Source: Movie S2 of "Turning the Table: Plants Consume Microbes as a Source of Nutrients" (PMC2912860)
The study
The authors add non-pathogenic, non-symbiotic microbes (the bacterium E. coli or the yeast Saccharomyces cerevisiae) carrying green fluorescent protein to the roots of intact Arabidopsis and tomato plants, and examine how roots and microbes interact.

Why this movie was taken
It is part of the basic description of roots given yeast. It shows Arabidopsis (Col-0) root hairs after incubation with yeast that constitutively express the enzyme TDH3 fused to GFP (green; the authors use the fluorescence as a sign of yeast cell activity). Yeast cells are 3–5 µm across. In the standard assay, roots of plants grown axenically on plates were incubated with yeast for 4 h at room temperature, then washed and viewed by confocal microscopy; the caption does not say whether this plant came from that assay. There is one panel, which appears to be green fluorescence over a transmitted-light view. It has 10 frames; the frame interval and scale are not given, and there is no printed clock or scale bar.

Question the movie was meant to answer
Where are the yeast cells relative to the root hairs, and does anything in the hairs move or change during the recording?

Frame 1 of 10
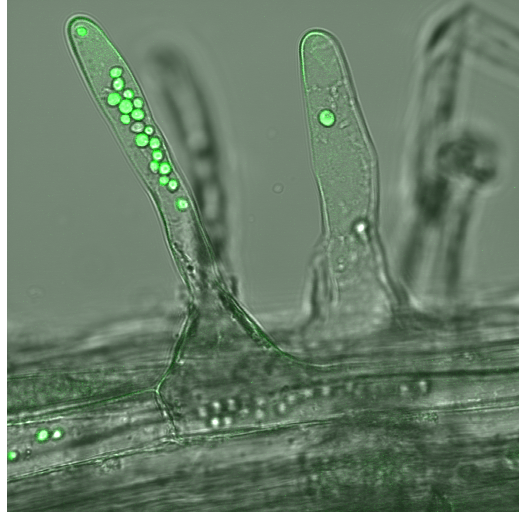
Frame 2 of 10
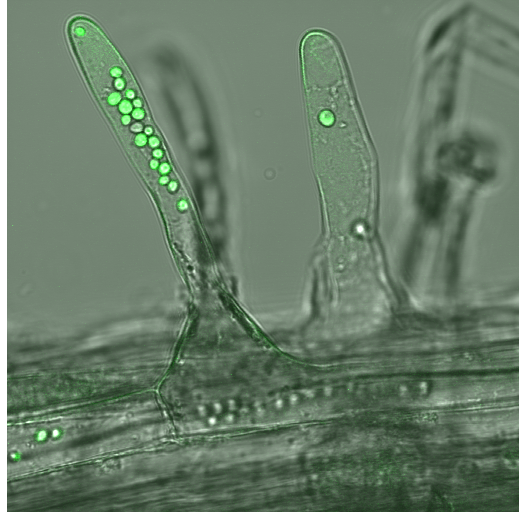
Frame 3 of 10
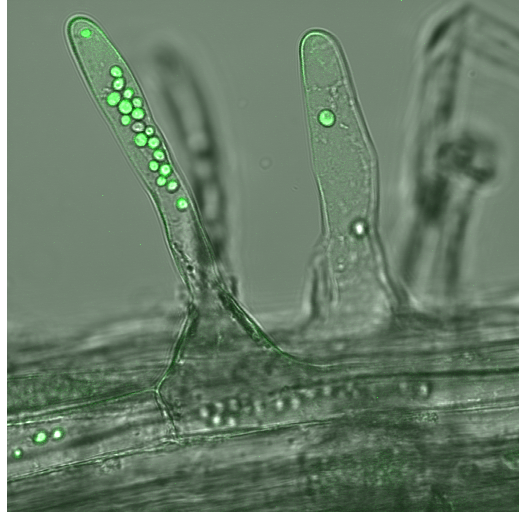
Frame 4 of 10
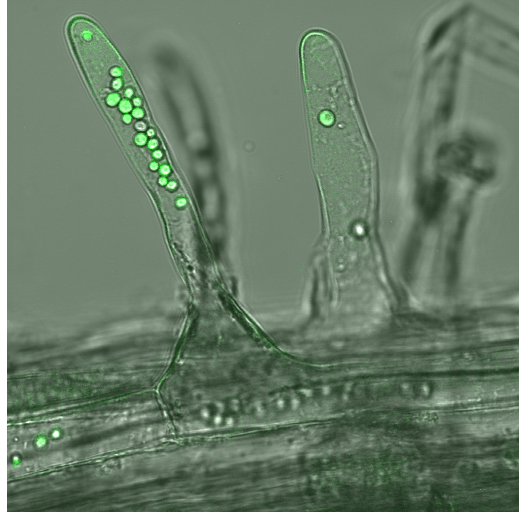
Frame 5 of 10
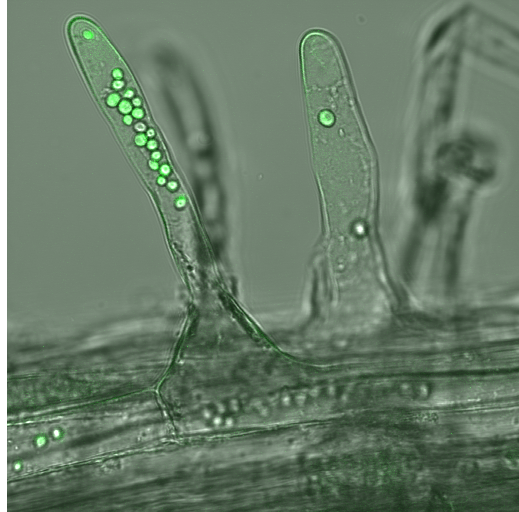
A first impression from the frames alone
About nineteen yeast lie within one hair that shows no breach, while the next hair holds one labelled body. Frames: nineteen round bodies, eighteen strongly labelled with TDH3-GFP, lie in the focal plane of the hair's side walls. They stay within its outline and move independently of the still walls. The neighbouring hair holds a single labelled body, and no comparable labelled yeast are stuck to the outer surfaces in this field. Knowledge: a root hair wall normally excludes particles of 3–5 µm. Inference: such uneven loading looks more like one rare entry event that admitted many yeast (local wall loosening or a wound out of view), or multiplication after entry, than steady uptake of single cells by every hair. No entry or division is seen.

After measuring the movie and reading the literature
Yeast crowd one root hair, fewer beside it
In one field, one Arabidopsis root hair holds about nineteen glowing yeast-like bodies and the next hair shows one, but neighbouring cells are not as empty as they look, nothing shows how the yeast got in, and the paper prints this same field and already calls microbe uptake patchy.

What cannot be tested comes first. Whether one rare breach let the yeast in would need a depth stack, counts over many hairs and killed or non-dividing yeast. None exists here, and no entry or wall gap appears in any of the five movies.

What is seen is one crowded hair of two in focus. It holds nineteen green bodies, one weakly labelled and one, at the tip, of less certain identity. They remain within its outline. Its walls drift at most 0.4 pixel, while the eighteen cluster bodies step 0.2-1.0 micrometre per frame without correlation. The tip spot and one cluster body drift steadily, so some streaming is possible. The next hair has one in-plane labelled body, almost still, and no green object was found in the medium. This supports enclosure but does not prove it.

A root hair is part of one epidermal cell, so the fair count is per cell, and there nineteen to one does not hold. The base of the crowded cell contains about fifteen to eighteen blurred bodies without green signal, moving as strongly as the cluster. The left cell has three labelled bodies. The second hair has an unlabelled sphere at its base and moving out-of-focus spots beneath. Calling the unlabelled ones yeast is inference. Most bodies also measure below the quoted 3-5 micrometres, with a method biased low.

Uneven loading recurs by eye in three of four other movies, one of them yeast and all three tomato; the fourth cannot be judged. Figure 1F shows crowded tomato cells beside nearly empty tissue.

The cause is open. A subset of permeable cells is my leading guess, close to the authors' plant-controlled uptake; the movie cannot separate them. Growth from one founder is unlikely if the standard four-hour assay in buffer applied. Bodies in several neighbouring cells count against one rare event. The shared fading reads as bleaching.

The paper prints this field as Figure 1E and comments on patchy, cell-level uptake. Salmonella crowding single Arabidopsis root cells and yeasts in seedling root hairs are published. All that is left as new is a count from one pair of hairs and an untested idea. The observation is real in part, and ordinary.

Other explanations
1. Plant-controlled uptake of yeast, cells differing in activity (authors' reading), about 30%. For: wall-loosening genes and cellulase rise. Against: those data are E. coli; no yeast is caught entering. It overlaps with the leading reading and the movie cannot separate them.
2. Multiplication after entry, about 10%. For: small bodies could be buds. Against: under the nominal 4 h assay in buffer after a 48 h culture one or two doublings at most (general knowledge of yeast); no budding in ten frames. The movie's own incubation is not stated and the frame interval is unknown.
3. Bodies are plant organelles or vesicles, about 8%. For: many measure below 3-5 um; green haze in hairs; the epidermal row is unlabelled. Against: GFP rims like yeast in S5 and Fig 3A. No yeast-free control shown.
4. Yeast above or below the hair, about 5%. Against: sharp with the side walls, confined, none in the medium. No depth stack.
5. Other or mixed, about 7%. One-plane sampling exaggerates the contrast whatever the cause.

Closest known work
Nearest: PMC2912860, the source (opened): same image and same patchiness; left over as new are only a count for one pair of hairs and the untested single-breach idea.
PMC2386236 (passages opened): GFP Salmonella in Arabidopsis root hairs at 3 h and many in single rhizodermal cells at 20 h, read as proliferation; a pathogenic bacterium, not yeast.
PMC6164190 (passages opened): Rhodotorula and Aureobasidium yeasts in root cells and hairs; entry put at the root-tip meristem; entry mechanism called unresolved.
PMC8150332 (passages opened): bacterial protoplasts said to multiply in root cells; not yeast.
PMC12862085: opening lines in search only. PMC3115117: follow-up, not available.

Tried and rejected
Automatic counting of blurred epidermal bodies: 42 peaks there at one threshold but 32 in a control patch, and 29 in the cluster that has about 18, so it over-counts; counting only mobile peaks gave 26-28 there, 24-26 in the cluster and 7-9 and 2-4 in controls, so I use motion only. Watershed sizing merged touching bodies (e 22.7 px, i 2.3 px); replaced by radial edges. Whole-pixel template tracks replaced by green centroids; weak body i is unreliable. Fade as loss of yeast activity: not supported. Stage drift: rejected. Diffusion constant and per-cell counts in other movies: not attempted, as frame interval and cell outlines are lacking.

